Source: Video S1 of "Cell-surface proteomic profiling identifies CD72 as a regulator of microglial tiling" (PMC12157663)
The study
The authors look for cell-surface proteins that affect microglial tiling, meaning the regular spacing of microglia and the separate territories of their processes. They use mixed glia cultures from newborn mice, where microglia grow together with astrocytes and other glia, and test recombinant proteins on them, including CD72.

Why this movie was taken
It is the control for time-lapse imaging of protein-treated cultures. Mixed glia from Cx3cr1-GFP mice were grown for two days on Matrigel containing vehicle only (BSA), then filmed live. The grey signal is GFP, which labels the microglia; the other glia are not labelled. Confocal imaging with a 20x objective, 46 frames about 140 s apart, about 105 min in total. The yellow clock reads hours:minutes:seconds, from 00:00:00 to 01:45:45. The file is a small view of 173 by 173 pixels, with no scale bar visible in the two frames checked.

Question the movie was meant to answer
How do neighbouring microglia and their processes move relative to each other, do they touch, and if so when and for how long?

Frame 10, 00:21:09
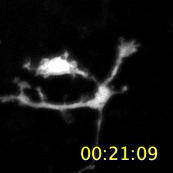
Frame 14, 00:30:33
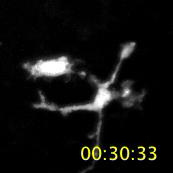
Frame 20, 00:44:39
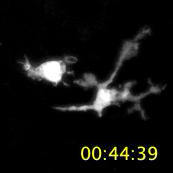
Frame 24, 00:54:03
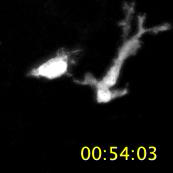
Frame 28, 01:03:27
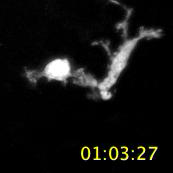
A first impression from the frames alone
Fixed hot spot: a bright focus stays still as its lamella remodels, and protrusions return there later. Seen: a knobbed stub ends at this spot at 21:09-25:51, a ring-like structure sits there at 28:12, and a compact bright focus holds nearly the same place from 30:33 to 49:21 while the lamella spreads, branches and shrinks. The stub still ends about there at 54:03-56:24. After it is absorbed, new lamellae and knobs occupy almost the same place from about 01:10:30 to the end, although the body has shifted. Inference: the cell may be gripping or engulfing an unlabelled object, or using a sticky site on Matrigel or an astrocyte. The ring that precedes the focus would fit a phagocytic cup. The notes do not mention the focus.

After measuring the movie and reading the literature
Microglial arm regrew to one spot
One cultured microglial cell withdrew a rear protrusion completely, moved its body about 34 pixels, and regrew a protrusion whose brightest point lay within a few pixels of a spot where an unmoving bright focus had earlier sat for about 21 minutes; what is at that spot cannot be told from the movie.

What is missing comes first. No label shows adhesion, cargo or astrocytes, so the cause is untested. One general test went against a special site: 11-12% of pixels equally far from the body were as often occupied. The pattern was seen once, in one cell, and not in the other movie.

What is seen is real. In this control movie a ramified microglial cell has a side protrusion pointing away from its neighbour. In frames 14-23, about 21 minutes, a compact focus on it stays within about 1 px SD while the lamella around it spreads, branches and shrinks. Some of its pixels are clipped. The stub is then absorbed, and the spot is dark in frames 26-29. The body's centre moves by about (14,-31) px. A new protrusion grows, and its brightest point, searched over the whole rear field, lies within 4 px of the old focus in 14 of 16 frames and within 6 px in all 16. The occupancy maps before and after match best at zero shift and not when moved with the body. That refutes the idea that the focus simply moves with the cell.

The claim must stay narrow. Protrusions in the first half hour used the neighbourhood, but their brightest point was within 4 px in only 1 of 4 and 3 of 7 frames, and their maps do not match best at zero. So I count one localised return, not two. Field-fixed matching is also common elsewhere: 8 of 29 windows in this movie and 14 of 22 in the rCD72 movie. The new protrusion roots on a shaft close to the spot, which makes coincidence plausible.

As to cause, a phagocytic cup is weakly supported. The ring in frame 13 is shallow, barely closed and about 6 px from the later focus, and cargo in a cell filled with GFP should look dark, not bright. A foothold on unlabelled matrix or astrocyte is my preferred inference (about 50%): the same cell has another fixed knob. Geometry is close behind (about 30%).

The source paper scores contact between cells only; Fig. 4E prints stills of this movie without marking the site, Fig. 3 is fixed images, and the supplement has no time-lapse. The nearest paper opened describes matrix-contacting podosomes in microglial lamellae. What is left as new is a single instance. Brightfield, astrocyte and adhesion labels, and revisit counts across the uncropped fields would decide it.

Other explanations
1) Geometry or chance, about 30%. For: equal-distance test not significant (11-12%); the new protrusion roots on a shaft about 8 px from the site; field-fixed matching is common in both movies (8 of 29 and 14 of 22 windows); n=1. Against: the body moved about 34 px, yet the brightest rear punctum is within 4 px in 14 of 16 later frames and zero shift is the best of 872 (overlapping shifts, so not a p value).
2) Engulfing or gripping an unlabelled object, about 17%. For: a ring-like lobe one frame before the focus; protrusion back at the spot. Against: ring shallow, hardly closed, not concentric; a phagosome should be a hole in cytosolic GFP (established knowledge), whereas the focus is bright and solid; no transport to the soma seen, it fades with the retracting stub. No cargo label, so untested.
3) Artefact (drift, duplicate frames, saturation), about 3%. No repeated frames; body and neighbour move differently from the site; clipping and a falling background make amplitudes relative. There is no true fiducial for stage drift.

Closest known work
Nearest: PMC3423073 (opened): microglial lamellae carry podosome superstructures that contact and degrade matrix, including Matrigel. Same: lamella-substrate contact. Different: podosomes are under 1 um and live minutes, and the passages read describe no site re-used after withdrawal.
PMC4167701 (opened): fibroblast adhesions mature where lamellipodia cycle; cycles of tens of seconds and about 1 um, labelled adhesions.
PMC9674339 (opened): zebrafish microglia make phagocytic cups at branch tips, about 40% aborted; cargo labelled.
PMC12782555 (opened): reactive microglia reversibly envelop, or oscillate between, neurons; by cell bodies, diseased slices.
PMC13419375 (opened): microglia contact stationary neuronal organelle sites; targets labelled.
Left as new: only the single instance of one protrusion regrown to a former focus after complete withdrawal and body displacement. Searches showed no such report among returned titles and openings; full texts of the rest were not read.

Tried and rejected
'Two exact returns' was in my first draft; dropped because frames 1-13 do not localise to the spot. Zero-shift match as evidence of a special site: dropped, it is common elsewhere (8 of 29 and 14 of 22 windows). Phagocytic ring: hole detector found nothing at the site in frames 10-15, though it found holes elsewhere in both movies. Equal-distance null: not significant; its first version let the lamella count as body. First rear correlation had a faulty mask, with no heavily occupied pixels; redone in checks. Left-knob tracking before frame 26 jumped and was not used. Fixed-window tracking in frames 5 and 26-30 follows no reliable punctum and was ignored.

